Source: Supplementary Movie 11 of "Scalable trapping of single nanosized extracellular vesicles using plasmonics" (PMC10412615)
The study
The authors work on chips with a gold film patterned with nanoholes, used to hold single nanosized particles and extracellular vesicles in liquid. An a.c. electric field can drive fluid flow (a.c. electro-osmotic flow, ACEO) along the chip, and a laser can excite a plasmonic cavity (a double nanohole aperture in the gold) to produce a local optical force.

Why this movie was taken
It is one of a set of control recordings with a single plasmonic cavity under the laser and no ACEO flow, so particles reach the cavity only by Brownian diffusion. The set varies particle concentration; here it is 10^8 particles/ml. No cells are filmed: the sample is 100 nm polystyrene beads in solution, fluorescently labelled, seen as bright spots by a camera on a fluorescence microscope. The infrared laser (973 nm) is itself visible to the camera: a label says the bright spot at the red arrow at the start is the laser, not a particle. Single panel; printed clock from 0 to about 4 min 20 s; labels give playback speed (3X or normal) and laser state. No scale bar is given.

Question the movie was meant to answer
Without ACEO flow, does anything change at the laser-lit cavity during the recording, and if so, when?

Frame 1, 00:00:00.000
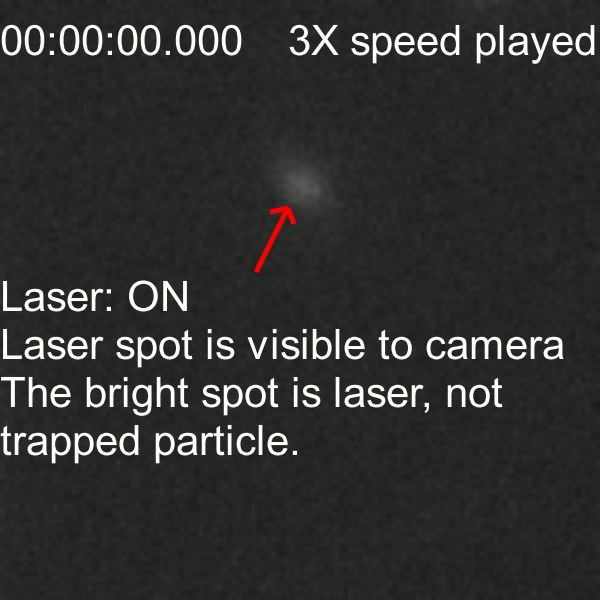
The system is a single double nanohole in a gold film, facing a dilute suspension of fluorescent 100 nm polystyrene beads that stand in for extracellular vesicles of similar size. When the 973 nm laser excites this cavity, the light field is squeezed into the gap between the two holes, and the steep gradient pulls in and holds a bead. That pull fades within a few hundred nanometres at most, so a bead must first come almost to the gap.

With no ACEO flow, only Brownian motion can deliver it. A 100 nm bead in water diffuses at roughly 4 µm²/s, and 10^8 beads/ml leaves about 20 µm between neighbours. Assuming a capture radius of a few hundred nanometres, I would estimate a typical wait of tens of minutes, though a single arrival is random and could come early. The recording therefore tests supply more than trap strength.

At the start the trap is switched on and, according to the label, empty: the faint, diffuse glow at the arrow is laser light reaching the camera, and it sets the baseline for judging any capture. No distinct bead is visible elsewhere, as expected at this dilution, although beads outside the focal plane would be missed.

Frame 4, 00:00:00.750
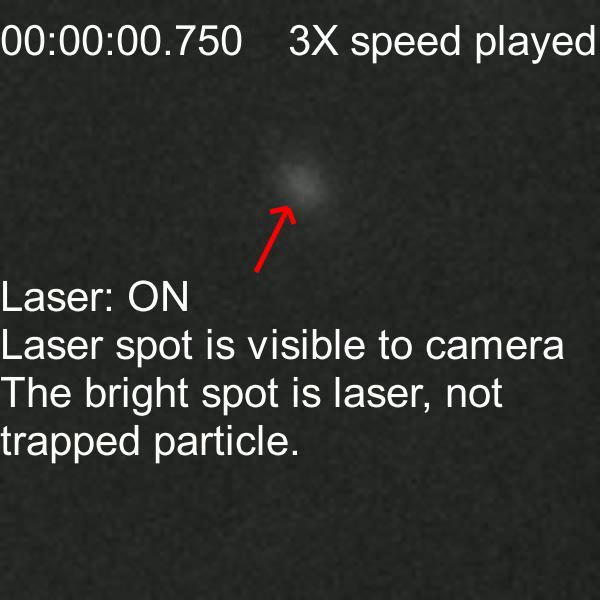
The cavity is still waiting for a bead: nothing was visibly captured in these 0.75 s. The laser glow at the double nanohole stays faint and diffuse, with only a slight change in its outline, whereas a captured bead should add a compact, lasting fluorescent spot. No bead can be made out drifting through the surrounding liquid either.

This fits supply by diffusion alone. At about 4 µm²/s, a bead wanders roughly 4 µm in this time, in a random direction, against a typical spacing of about 20 µm, so an arrival this early would have been a lucky one. The interval is too short to say anything about how strongly the trap would hold a bead.

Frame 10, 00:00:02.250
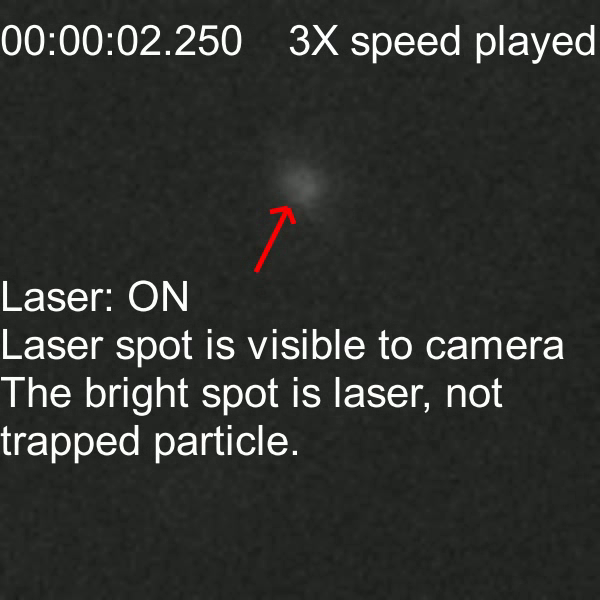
The double nanohole still holds no visible bead after 2.25 s of illumination. The laser light at the cavity looks slightly rounder than before but no brighter, and that difference is within its flicker from moment to moment; a captured bead should instead add fluorescence that stays. No bead can be made out approaching through the liquid.

The lit cavity therefore shows no sign of drawing beads in from a distance. That fits a short-range optical pull, but with no bead in view to act as a tracer, the movie cannot rule out weak flow or drift caused by the laser warming the gold. By now a bead would have wandered about 7 µm on average, still well short of the roughly 20 µm spacing, so an empty trap remains the expected result.

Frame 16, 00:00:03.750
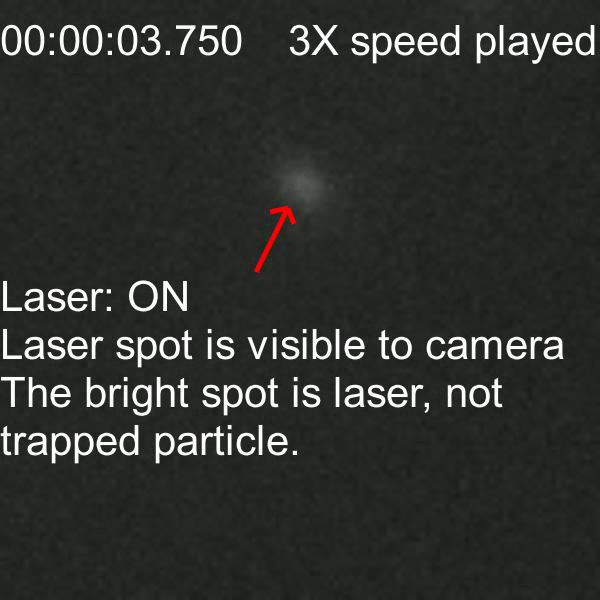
The double nanohole is still waiting for its first bead at 3.75 s. The laser glow stays at its starting level and shifts only slightly in outline, within its usual flicker, and no bead comes into view nearby.

My earlier notes compared a bead's wandering distance with the spacing between beads, but the small size of the target matters more. Even a bead that crosses the 20 µm gap will usually miss a capture zone a few hundred nanometres wide. With the same assumed diffusion rate and capture radius, and beads arriving only from the liquid side of the gold, I estimate less than a 1% chance of an arrival by now, and perhaps 20% over the whole recording. The empty trap is therefore expected, and says nothing yet about whether the optical force could hold a bead that did arrive.

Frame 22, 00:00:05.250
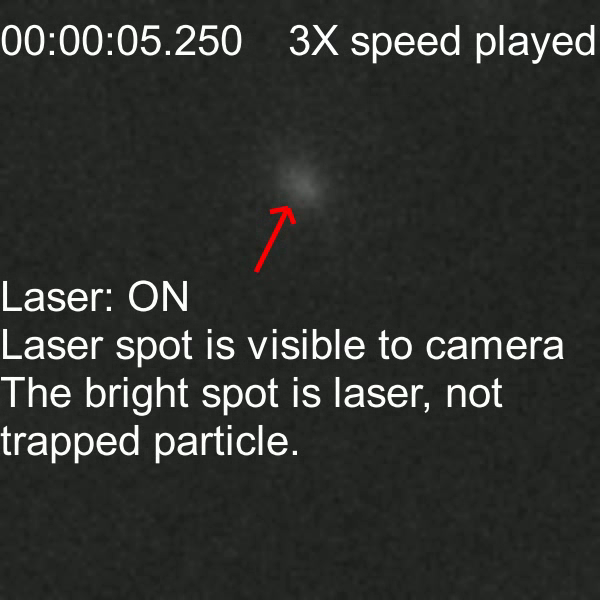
The double nanohole is still empty at 5.25 s: the laser light at the cavity shifts slightly in shape but returns to about the same faint level, and no compact, lasting bead signal has been added. No bead is visible in the liquid around it either.

Waiting longer does not make the next second more likely to bring a bead. With my assumed values, diffusion settles around so small a target within a fraction of a second, after which the arrival rate stays nearly constant, at somewhat under 0.1% per second. The trap has no way to raise that rate from afar unless the liquid itself moves, which is the job ACEO would do. A bead could still have brushed past briefly without being caught or seen, so what the movie supports so far is the absence of a lasting capture, not of every encounter.

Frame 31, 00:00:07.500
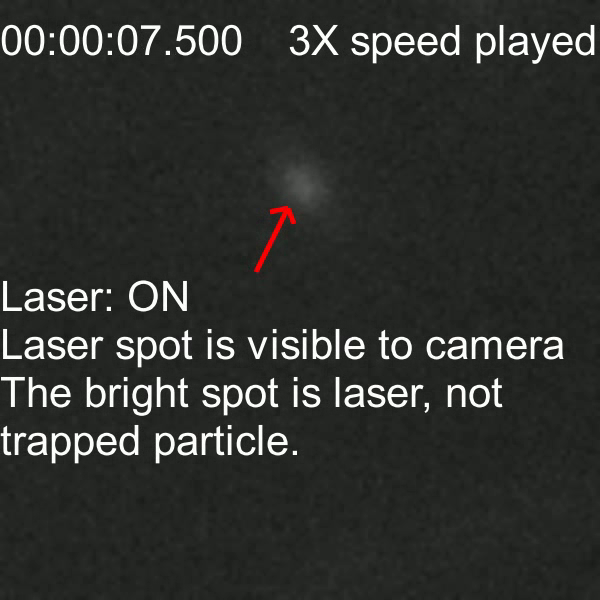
The double nanohole remains without a captured bead at 7.5 s. The laser light at the cavity holds its faint level, varying in shape and brightness only as much as it has from moment to moment since the start, with no step up that lasts. The surrounding liquid shows only camera noise, with no spot that persists and moves as a diffusing bead would.

The quiet interval tells us little beyond steady waiting: with my assumed values, the chance of an arrival so far is still only about half a percent. The steady glow does suggest that the laser's delivery to the cavity is roughly constant, so it remains a usable baseline, and a lasting jump in signal later would be hard to explain by laser flicker alone.

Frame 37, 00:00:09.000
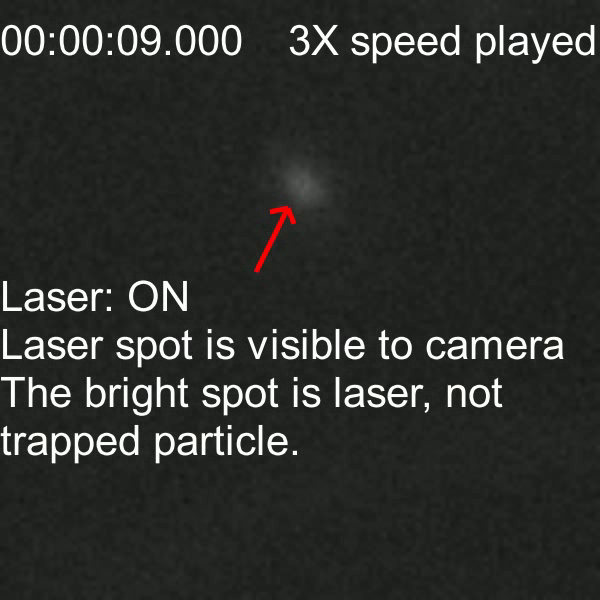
The double nanohole goes on waiting with no captured bead at 9 s. The laser light at the cavity brightens no more than its usual flicker over these 1.5 s and then settles back to about its earlier level, so nothing lasting has been added at the gap. With my assumed values, the chance of an arrival by now is still under 1%, so this emptiness is what diffusion alone predicts.

The gold around the cavity also shows no stationary bead spot, so there is no visible sign of beads sticking to the surface in this view. That matters for later: a bead that merely stuck near the gap could look like a trapped one. Only its behaviour when the laser is switched off would help separate the two, since an optically held bead should diffuse away.

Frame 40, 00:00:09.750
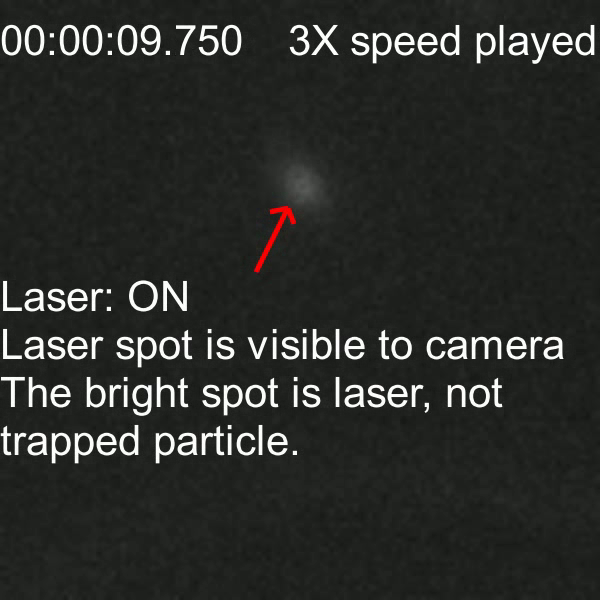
The double nanohole still holds no visible bead at 9.75 s. The laser glow at the cavity looks slightly rounder than 0.75 s earlier and is brighter only within its usual flicker. The rest of the field has dimmed evenly by about a tenth since 8 s, which points to less background light reaching the camera rather than to any bead. Supply by diffusion remains enough to explain the wait.

One limit on this reading is that no bead has yet been seen anywhere in the movie, so how bright one looks on this camera is unknown. A trapped bead need not outshine the laser to be noticed, however. The glow at the cavity has varied by only about 3% from moment to moment, so a lasting rise well above that would stand out. A free bead would be harder to see, because it blurs as it diffuses and soon leaves focus. The evidence for an empty trap is therefore stronger than the evidence for bead-free liquid around it.

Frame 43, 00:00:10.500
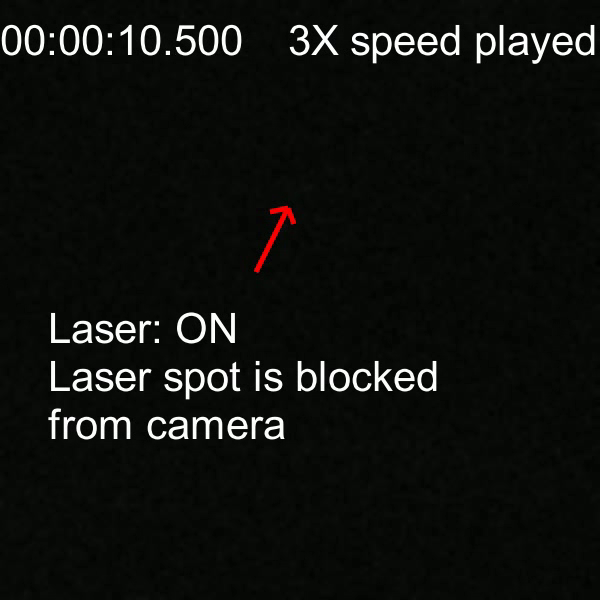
The trap probably stays on and empty; what changed is the detection. According to the label, the laser still excites the double nanohole but its light is now blocked from the camera, probably by a filter that should still pass bead fluorescence. The glow at the cavity disappears and no compact spot is left behind. A fluorescent bead held at the gap should have remained, so this is more direct evidence of an empty trap than the earlier frames gave, and it supports the label's claim that the glow was laser light.

The surrounding field darkens too, perhaps because scattered laser light is also removed, though a change in exposure or display contrast could contribute. Free beads are still not visible.

My earlier plan to use the laser glow as the baseline no longer applies: a capture must now appear as a lasting spot against darkness, while the label alone tells us that the laser is on.

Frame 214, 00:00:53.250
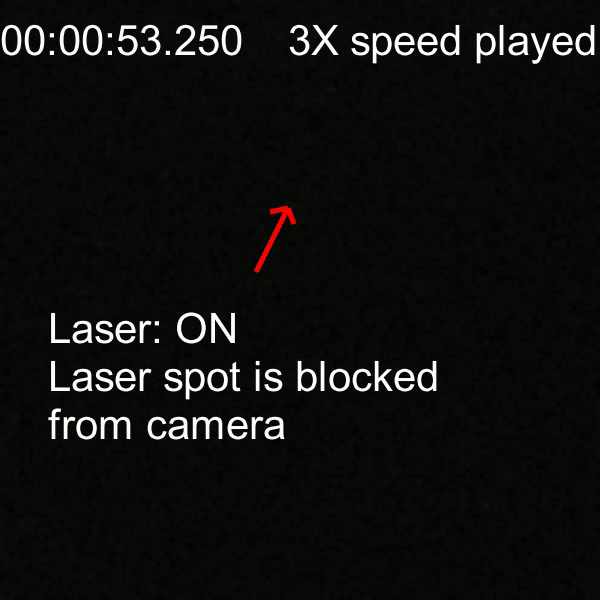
The double nanohole gains no bead over these 43 s, but a free bead probably passes at a distance. With the laser on according to the label, the cavity site stays as dark as its surroundings. From about 37 s a faint, broad glow comes and goes at the margin of the view, and by 46 s it has shifted across the field well away from the cavity. By 53 s only a weak haze remains. A signal that lasts about 10 s and changes place is best read as a bead wandering far out of focus, above the gold, although its path is partly hidden.

This shows that the liquid is not empty and that a visit to the neighbourhood is not enough. A free bead would typically wander about 30 µm in 43 s, more than the estimated spacing, so the beads around the cavity have probably exchanged places, yet none was held. That fits a tiny target with only short-range pull. With my assumed values, the chance of an arrival by now is still only 4–5%, so the empty trap remains expected and does not show that the trap is weak.

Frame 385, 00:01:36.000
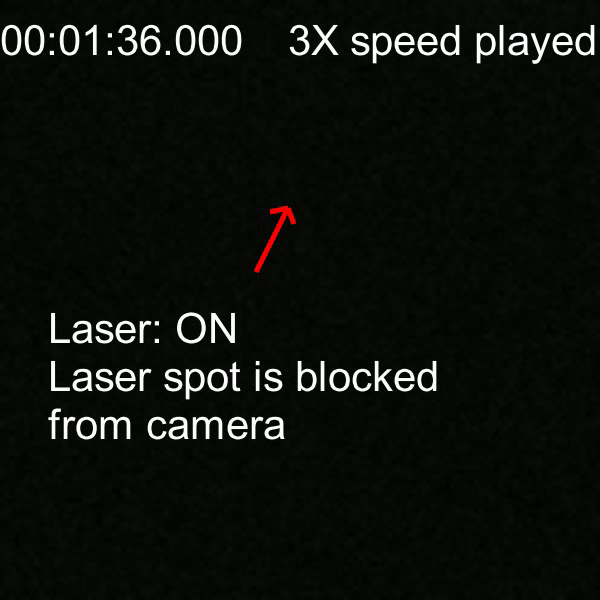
The double nanohole shows no lasting capture over another 43 s: with the laser on according to the label, the cavity site stays as dark as the surrounding gold, and only camera noise varies. With my assumed values, the chance of an arrival by 1 min 36 s is about 8%, so an empty trap is still the expected outcome.

The longer wait also tests for slow processes that might gather beads without ACEO. Gravity should contribute almost nothing, since a 100 nm polystyrene bead settles in water at only about 0.3 nm/s. Laser heating of the gold could drive weak convection or push beads along the temperature gradient, but no cluster or glow builds up around the cavity. That argues against strong accumulation of beads there, though a weak drift of a few unseen beads remains possible.

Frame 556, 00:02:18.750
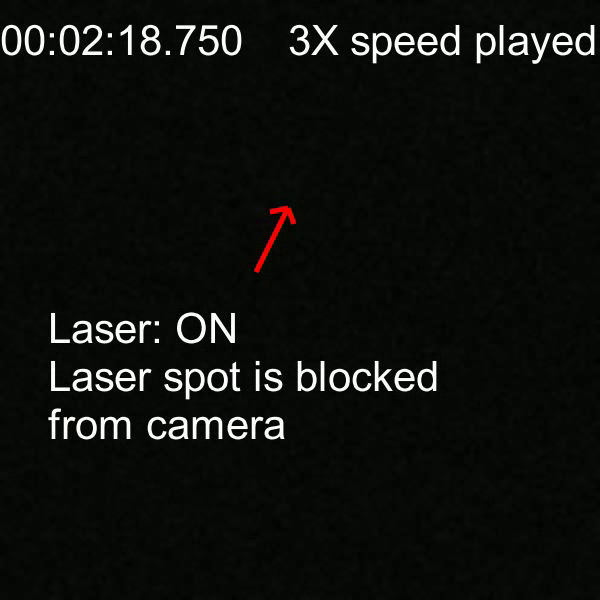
The double nanohole still shows no capture at 2 min 19 s, although a free bead has probably wandered past it. A broad, faint glow enters the view at about 1 min 49 s and spreads over the region of the cavity near 1 min 56 s. It sharpens into a compact spot at about 2 min 5 s, about ten widths of its own blur from the cavity, then moves off and leaves the view by about 2 min 8 s. This is probably one bead descending toward the gold, which sharpened its image, and then leaving, though the faint stretch could hide a second bead. The cavity site stays dark throughout, with the laser on according to the label.

The pass tests the reach of the trap. A bead that drifts over while well out of focus is probably micrometres above the gold, beyond a short-range optical pull, so it escapes. It does not fall into the lit cavity from a distance.

The accumulated wait also sets a rough limit that does not depend on my assumed capture radius. No lasting capture in 139 s makes a true rate above about one per 45 s unlikely. At this concentration and diffusion rate, that argues against efficient collection of beads from beyond about 9 µm. That limit is still some 30 times my estimated rate.

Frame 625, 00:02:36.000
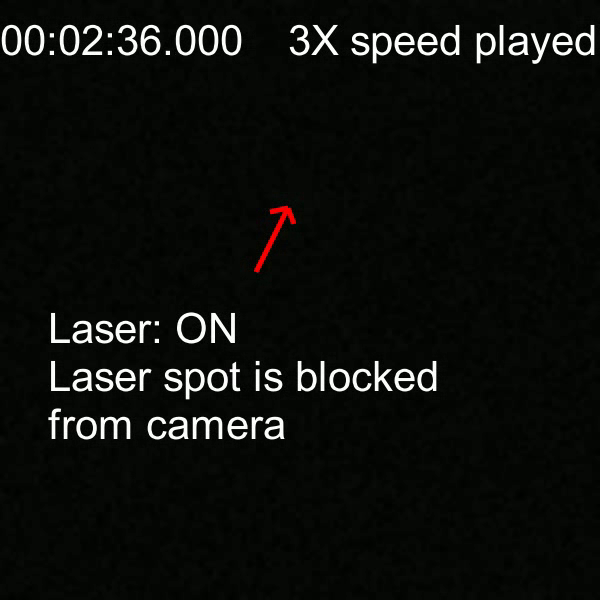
The double nanohole did not visibly change over these 17 s. With the laser on according to the label, its site stays as dark as the surrounding gold, with no compact spot persisting against the camera noise, and no bead can be followed through the liquid. With my assumed values, the chance of an arrival by 2 min 36 s is still only about 11%, so diffusion alone explains the empty trap.

What this one dilution cannot do is tell a scarce supply from a trap that fails to hold, which is presumably why the set varies concentration. Diffusive arrivals should rise in proportion to bead number: with the same assumptions, ten times more beads would shorten the typical wait from about 20 min to about 2 min. A trap that stayed empty much longer than that would point to poor holding instead.

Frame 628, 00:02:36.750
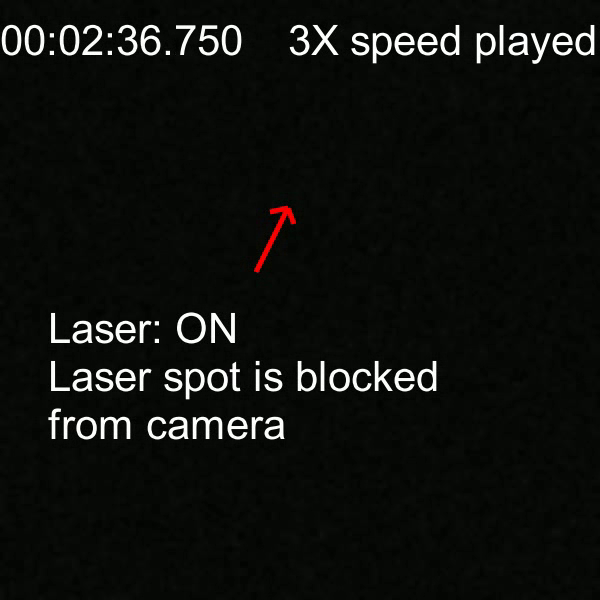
The double nanohole did not visibly change over these 0.75 s. With the laser on according to the label, its site stays as dark as the surrounding gold, and no compact bead signal appears there or nearby. The background looks very slightly lighter in patches across the field, but it is not centred on the cavity and is no larger than the camera's usual flicker, so it is not evidence of a bead arriving.

So short an interval adds almost nothing to the wait: with my assumed values, the chance of an arrival in it is about 0.06%. Continued emptiness is what diffusion alone predicts, and the movie still cannot say how firmly the trap would hold a bead that reached it.

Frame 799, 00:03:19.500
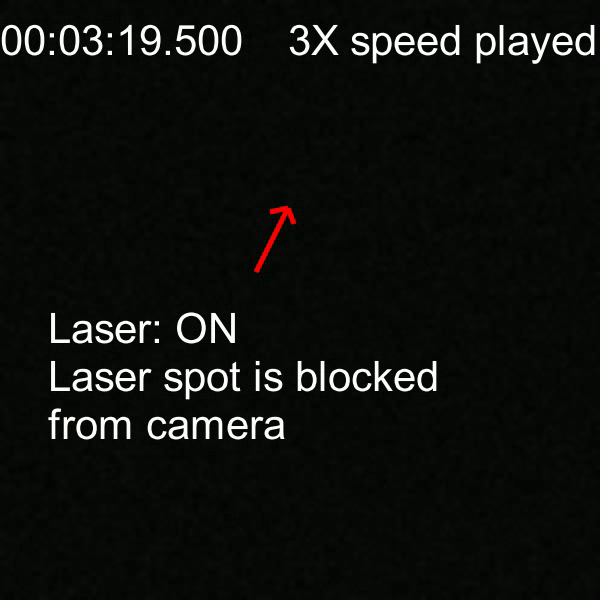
The double nanohole shows no lasting capture over another 43 s. With the laser on according to the label, its site stays as dark as the surrounding gold, no compact bead signal persists there, and the rest of the field varies only as camera noise does. With my assumed values, the chance of an arrival in this interval is about 3%, and about 14% since the start, so slow supply by diffusion still explains the empty trap.

The longer wait tightens the earlier limit. No visible capture in about 200 s makes a true rate above roughly one per 65 s unlikely, which argues against efficient collection of beads from beyond about 6 µm, rather than 9 µm. This is still some 20 times my estimated rate, so it fits a short-range pull without proving one, and it still assumes that a held bead would be visible.

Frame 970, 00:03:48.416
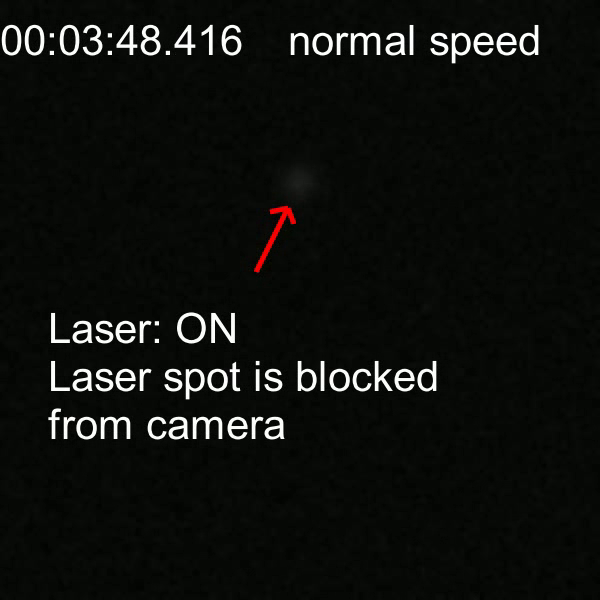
The double nanohole has captured its first bead, at about 3 min 43.1 s. A faint, broad spot appears beside the cavity at about 3 min 40.5 s and wanders back and forth for 2–3 s. It passes to the far side, comes back, and sharpens at the cavity. It then stays in place for the rest of the interval, more than 5 s. A free bead would typically wander about 9 µm along the gold in that time, so something is holding this one. Over the last second or so of the approach the spot's total fluorescence already matches that of the held bead, so the wanderer and the captured bead are almost certainly the same one.

The approach reverses direction repeatedly instead of heading straight in, as Brownian delivery predicts, and the bead stops only on reaching the cavity. With my assumed values, an arrival by now had about a 16% chance, so diffusion with some luck suffices. Optical trapping is the likeliest hold, but sticking to the gold remains possible until the laser goes off.

The held bead is dimmer than the laser glow was, at about 40% of its peak. That would still have been a step far above the glow's 3% flicker if the camera settings were the same, so it supports my earlier reading that the trap was empty.

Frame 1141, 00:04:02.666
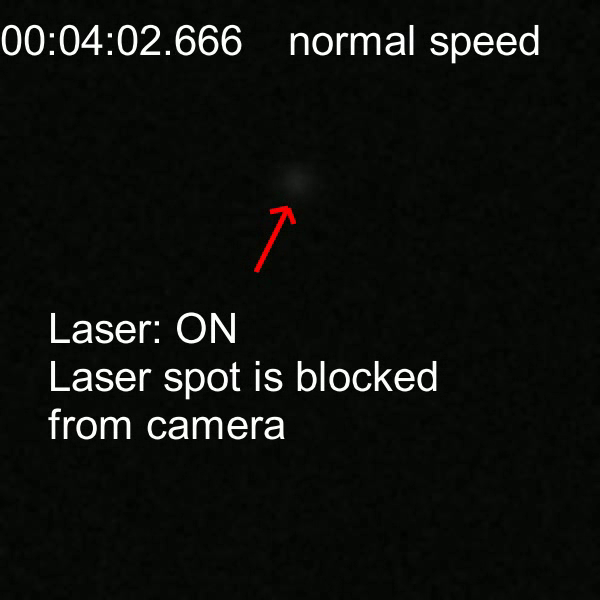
The double nanohole keeps hold of its bead through 4 min 2.7 s, about 19 s after it was first seen there. The bead's signal stays at the same place beside the arrow, varying only within flicker. A free bead would typically wander about 17 µm along the gold in that time, so a chance visit is now very unlikely.

If the hold is optical, its duration says something about trap depth. A bead would diffuse across a pocket of about 200 nm in roughly 5 ms, so staying thousands of times longer suggests an energy well of at least several times the thermal energy, perhaps 8 kT, though one hold makes that rough. Sticking to the gold would look the same while the laser is on.

No lasting step up suggests a second bead has joined, and there is no clear fading from bleaching. The long wait therefore looks more like scarce supply than a failure to hold.

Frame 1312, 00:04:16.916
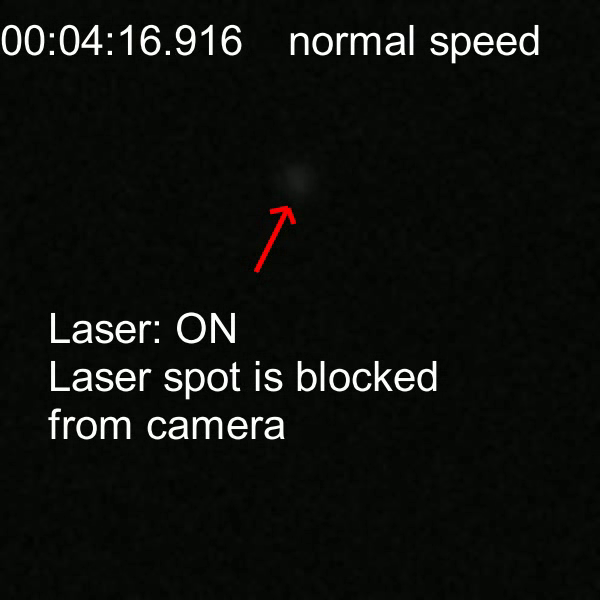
The double nanohole still holds its bead at 4 min 16.9 s, about 33 s after it first appeared there, and nothing else visibly changed. The bead's signal stays at the cavity, where a free bead would typically have wandered about 23 µm along the gold. It shows no lasting step up from a second bead and no clear fading.

The longer hold adds little about trap strength: well depth grows only with the logarithm of holding time, so my rough 8 kT would rise to about 9 kT. A bead stuck to the gold would look the same, so my last note was too quick to take this hold as evidence that the trap holds well; with the laser still on, that remains untested.

Supply is also loosely constrained. A single arrival after roughly 220 s fits typical waits from about 1 min to over 2 h, which includes my 20 min estimate.

